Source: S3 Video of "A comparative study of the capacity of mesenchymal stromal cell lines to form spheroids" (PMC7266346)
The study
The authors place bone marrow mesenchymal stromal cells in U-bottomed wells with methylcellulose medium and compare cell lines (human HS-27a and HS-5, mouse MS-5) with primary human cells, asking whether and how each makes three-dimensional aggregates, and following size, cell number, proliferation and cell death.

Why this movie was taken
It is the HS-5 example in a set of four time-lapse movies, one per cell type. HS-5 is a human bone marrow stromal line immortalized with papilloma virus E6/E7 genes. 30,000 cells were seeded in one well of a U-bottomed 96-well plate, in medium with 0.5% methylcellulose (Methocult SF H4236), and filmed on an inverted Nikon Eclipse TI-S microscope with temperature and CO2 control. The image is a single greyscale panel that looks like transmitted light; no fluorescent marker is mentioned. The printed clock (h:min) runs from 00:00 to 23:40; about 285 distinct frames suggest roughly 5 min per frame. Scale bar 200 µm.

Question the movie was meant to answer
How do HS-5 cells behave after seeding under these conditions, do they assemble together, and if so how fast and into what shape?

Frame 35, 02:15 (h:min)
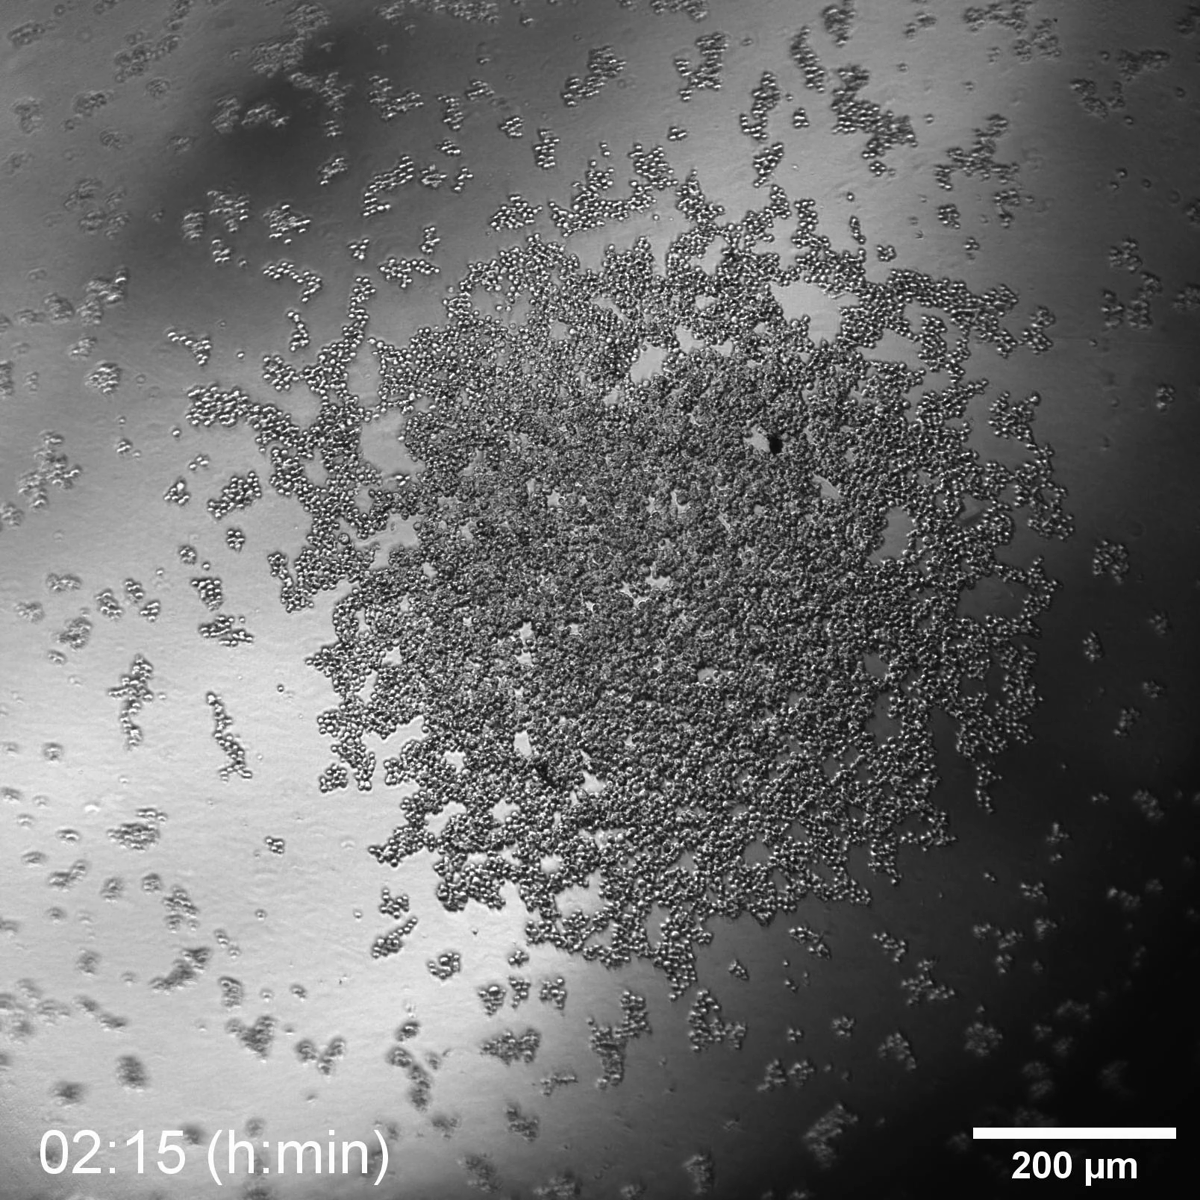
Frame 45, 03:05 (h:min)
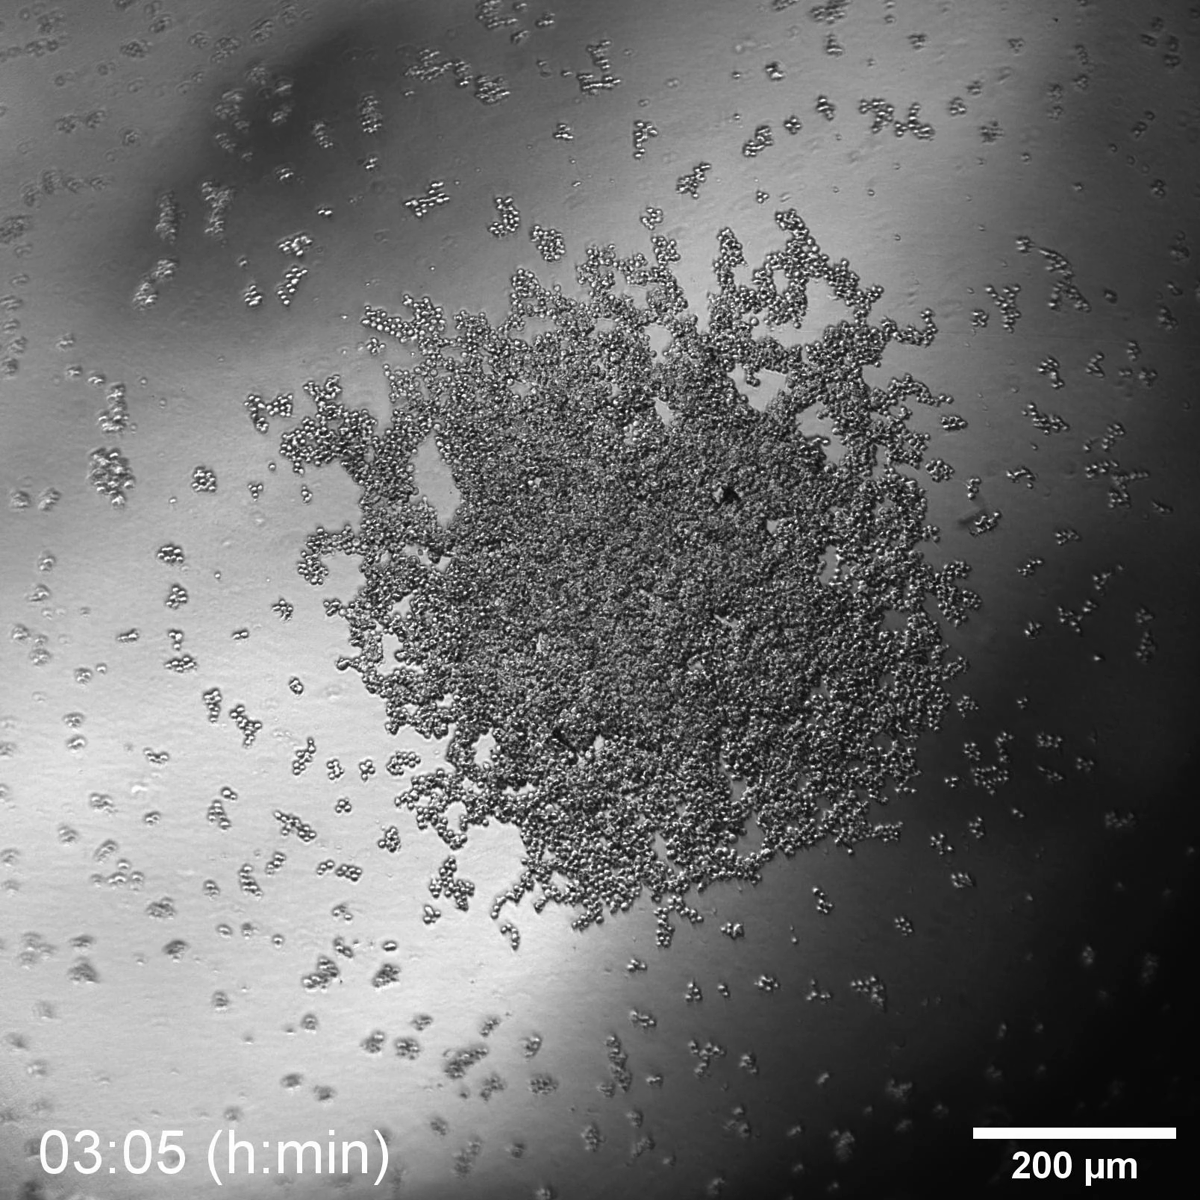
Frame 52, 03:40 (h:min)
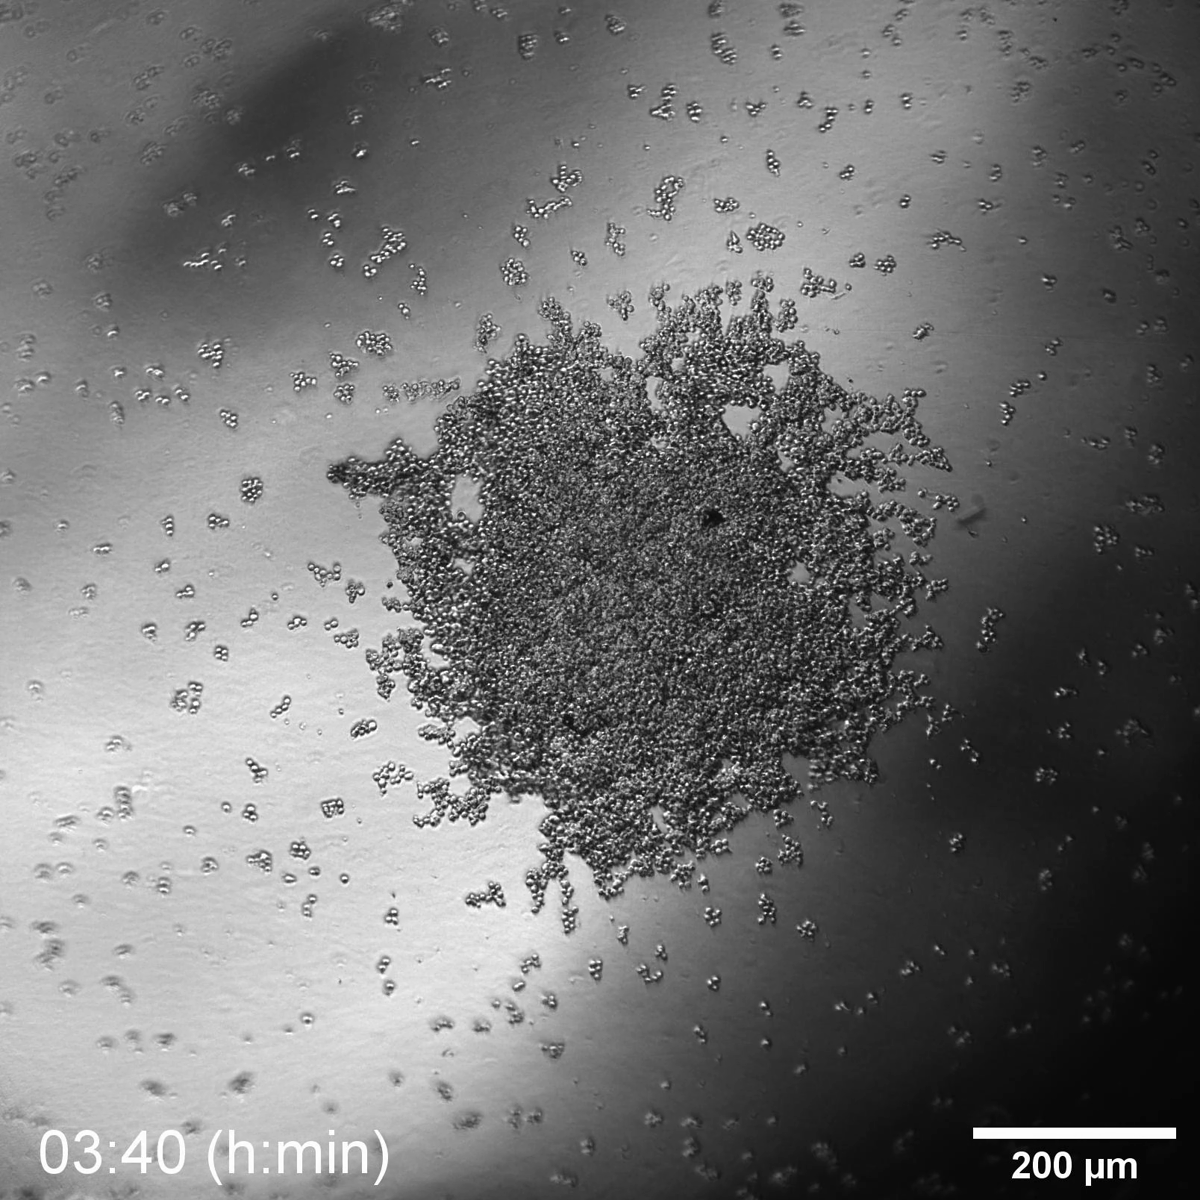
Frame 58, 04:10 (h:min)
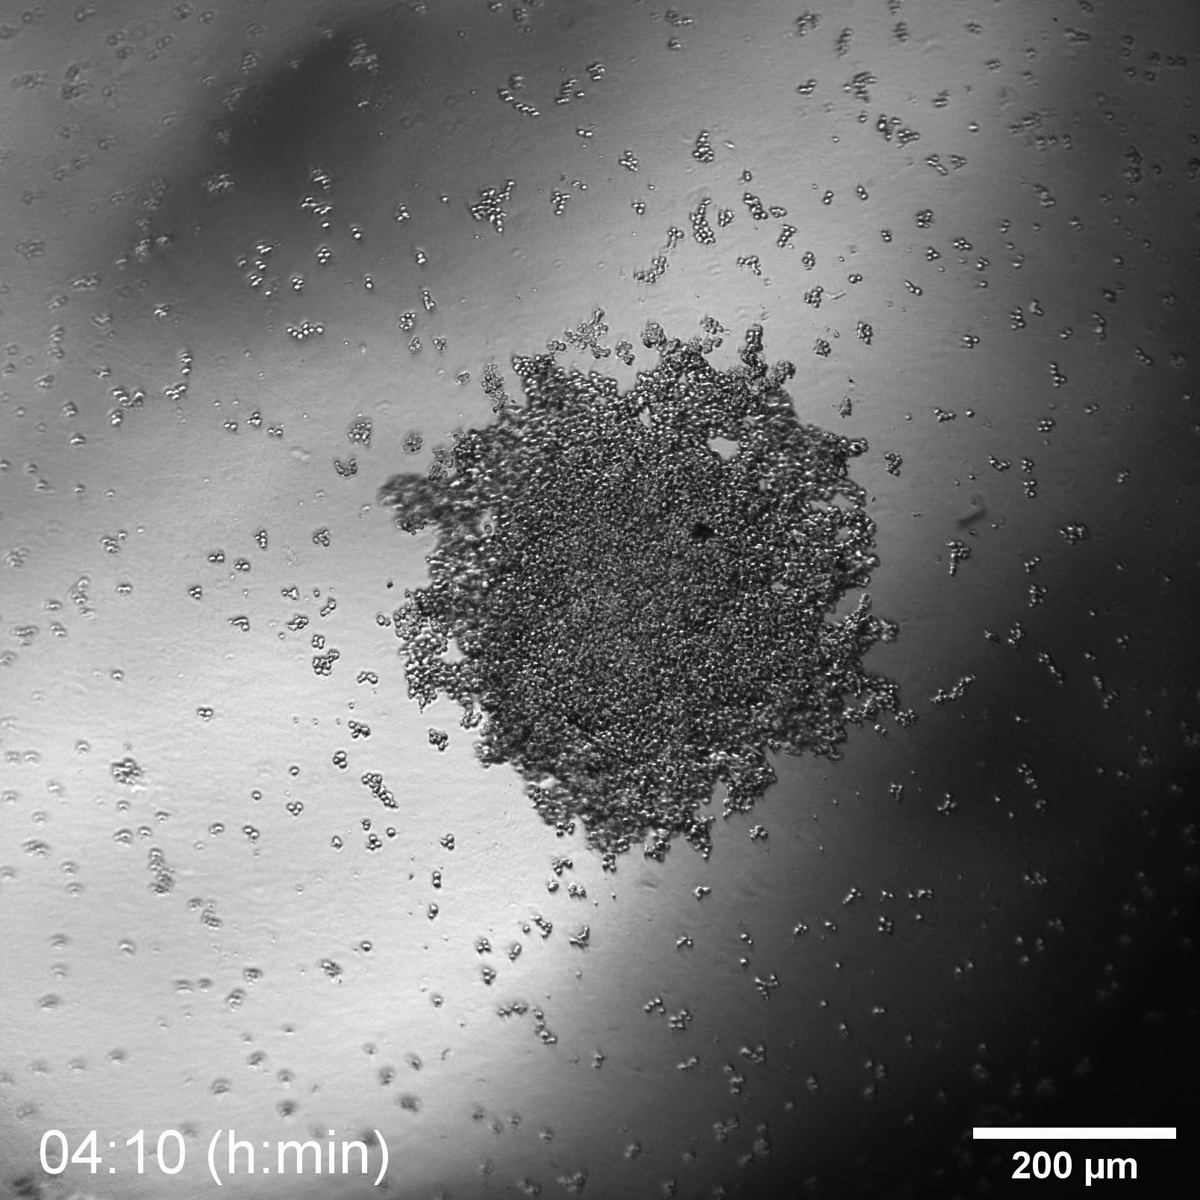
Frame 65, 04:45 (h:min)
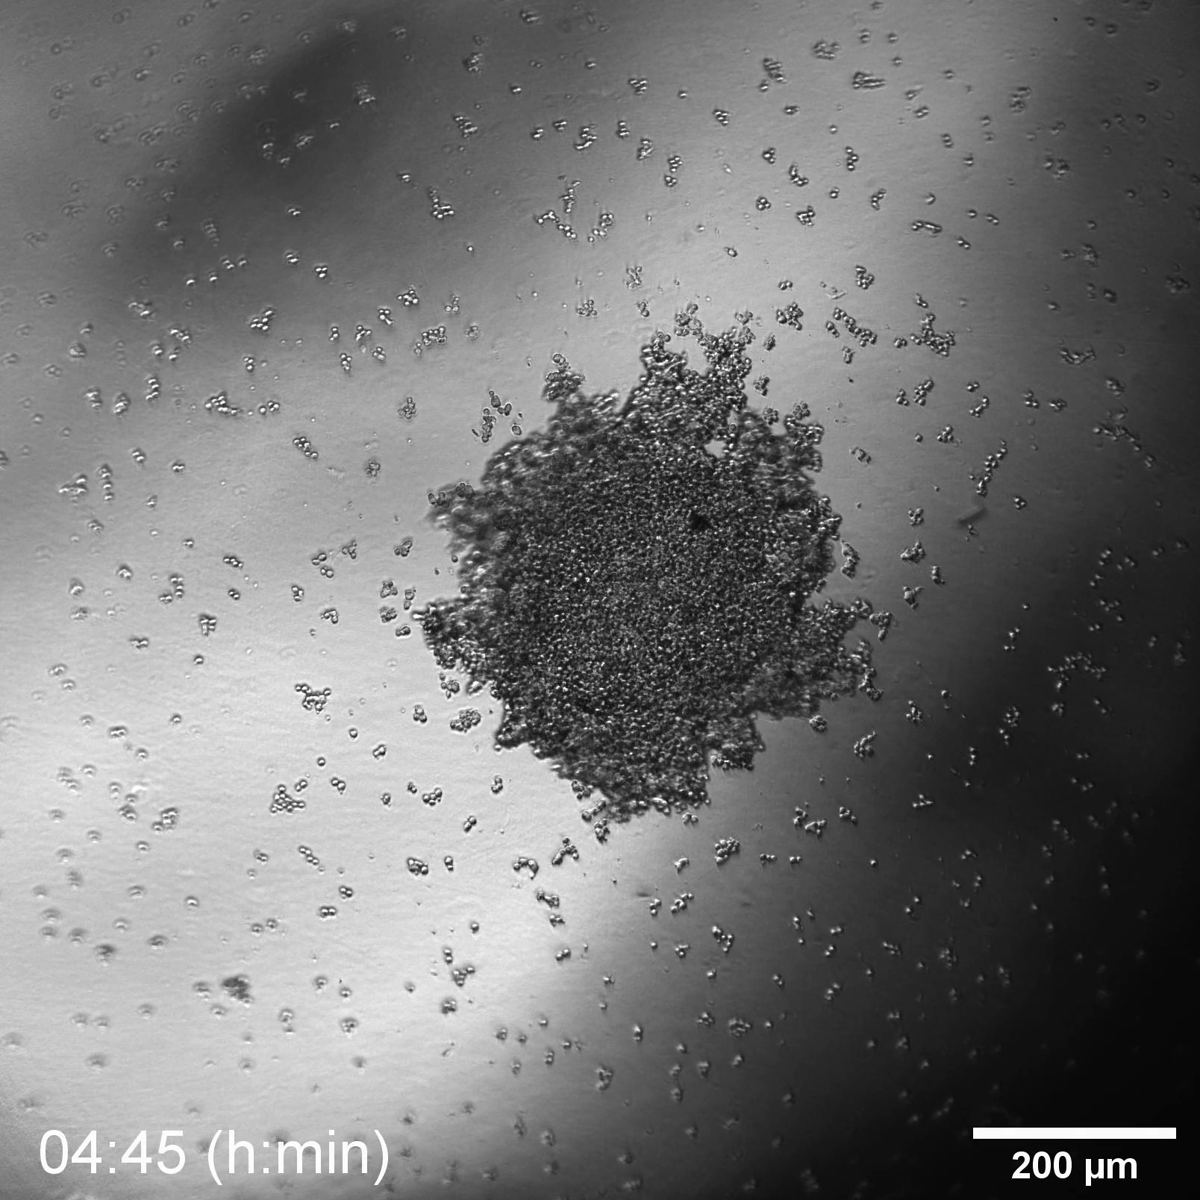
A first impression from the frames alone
Raft shrinkage speeds up about three hours after the start, then drops abruptly. Frames: the width estimates in the notes give about 1.6 µm/min of diameter loss for 02:15-03:05, 2.7 for 03:05-03:40, 3.8 for 03:40-04:10 and only about 0.6 for 04:10-04:45. The contact sheets also show the largest step between about 03:20 and 04:10. Meanwhile the upper embedded clump slows. Passive collection on a flattening, increasingly crowded floor should only slow down. Inference: a second driver switches on at about 3 h, for example recovery of trypsin-cleaved cadherins, secreted matrix or restored cortical contractility, or else a mechanical instability such as release of the rim from the wall. The onset of active compaction might therefore be dated from a bright-field movie. Retraction of the left arms contributes to the width, so the size of the burst is uncertain.

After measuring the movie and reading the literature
Late shrinkage burst comes from the outline
In one well of HS-5 cells the floating sheet seems to shrink faster at about three hours if its width is measured, but following the cells inside it shows contraction slowing steadily, so this movie gives no sign of a late "switch-on" of contraction.

No perturbation or replicate HS-5 well exists, so cause cannot be tested; all statements concern one well.

HS-5 cells form a lacy raft that draws in to a round spheroid. The first reader, estimating widths by eye, saw diameter loss climb to 3.8 um/min by 04:10, then fall to 0.6, and proposed a contractile or adhesive driver starting at three hours.

The movie has no spliced frames in this period. Segmenting every frame, I find that width loss does rise, from 2.1 to 3.5 um/min, but at 03:05-03:40, and then eases to 2.5 and 1.55. Height does not follow it. Diameter from area stays near 2.3-2.7 um/min until about 04:10 and then declines; area loss slows at the middle threshold, though at the loosest it rises slightly first. Relative to size the outline does speed up, from 0.29 to 0.455 %/min.

Does the tissue contract faster? I followed texture inside the raft; artificial shrinkage of 1-4% was recovered closely. The material rate falls from 0.72 %/min at 2.2 h to 0.50 at 3.2 h, 0.41 at 4.2 h and 0.24 at 5.5 h. Inner and outer zones agree, and so does the one pair of dark clumps.

Between frames 35 and 45 the material shrank to 0.75 of its length, the outline only to 0.87; afterwards they match. Carrying the outline with the measured contraction leaves 31% of raft area per hour unaccounted for early, then 10-16%. Loose cells nearby halve meanwhile. I infer that addition at the edge holds the outline out early. Against this, the new area did not trace back to loose cells more than chance, and loose area relative to raft area did not fall; a less contractile rim is the alternative. Either way there is no burst inside.

Among the other three movies, primary cells are flat then falling and HS-27a falls, apart from a spike at a stage jump. MS-5 speeds up in this window, but in its rim, not its inner zone. So the method can detect a rise, and rim-only bursts occur in another line.

The paper reports times to round spheroids, attributes the cell-line delay to sedimentation, notes the MS-5 flat disk, and plots perimeters from day 1; Figs 1-4 and S1 were viewed. PMC6361217 already reads phases from area-change rates. What remains is a caution: outline width or area is not a clean clock for active compaction.

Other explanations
The deciding tests (contractility, ROCK or cadherin block; enzyme-free detachment; replicate HS-5 wells) cannot be run from these files.
1) A second active driver switching on at about 3 h. Predicts a rise in material strain rate; it falls, and clump separation agrees. A slow change hidden under the decay is not excluded. About 7%.
2) Mechanical release of the rim from the wall. Predicts a jump in outer strain or one-sided motion; outer strain is smooth, and sector radii shrink together over frames 45-58 (E 318 to 245, W 333 to 258, N 332 to 263, S 342 to 272 um). A rim-only speed-up outside the tracked windows is possible, as MS-5 has one. About 5%.
3) Timing or stage artefact. HS-5 frame differences and strain are smooth. HS-27a has such a case: strain 0.718 at frame 58 against 0.276 and 0.244 nearby, with raft displacement of 16-25 px at frames 58-59; whether an interval is missing there is not shown. About 2%.
4) Rim contracting less than the interior, instead of edge addition, as the cause of the early outline lag. Same outline effect, still no burst. About 25% as the cause of the lag.
5) Noise in hand-estimated width: 3.8 then 0.6 um/min becomes 2.5 then 1.55 when segmented. A contributor.

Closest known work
Nearest opened: PMC6361217 (passages). Same: projected-area shrinkage rate from time-lapse used to separate aggregation, compaction and growth, with E-cadherin, actin, microtubule and FAK perturbation. Differs: HC11, 4T1 and T47D, slower phases, no tracking inside the aggregate.
PMC6023212 (opened, passages): bright-field area and circularity of more than 700 spheroids every 5 min for 16 h; no interior strain.
PMC7787963 (abstract only): fibroblast aggregation, motility and N-cadherin.
PMC4426301 (not available): human MSC aggregate compaction.
Left as new: only the comparison of outline with interior contraction in one HS-5 well, a measurement caution.

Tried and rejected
First segmentation returned nothing; replaced. Low-threshold masks leak into neighbouring clusters, so opened core masks at three thresholds were used. Exponential and sigmoid fits to diameter leave correlated residuals of 9-13 um, so the outline is not claimed to be a perfect simple decay. Direct proof of docking by back-projecting new edge area failed (31-41% loose cells, near background). My earlier statement that MS-5 tissue as a whole re-accelerates at frames 46-56 is withdrawn: the inner zone stays flat then, and only the rise at frames 64-76 includes it (0.24 to 0.37). Primary cells are flat, not falling, over frames 35-52. Lower dark clump unreliable after about frame 50.

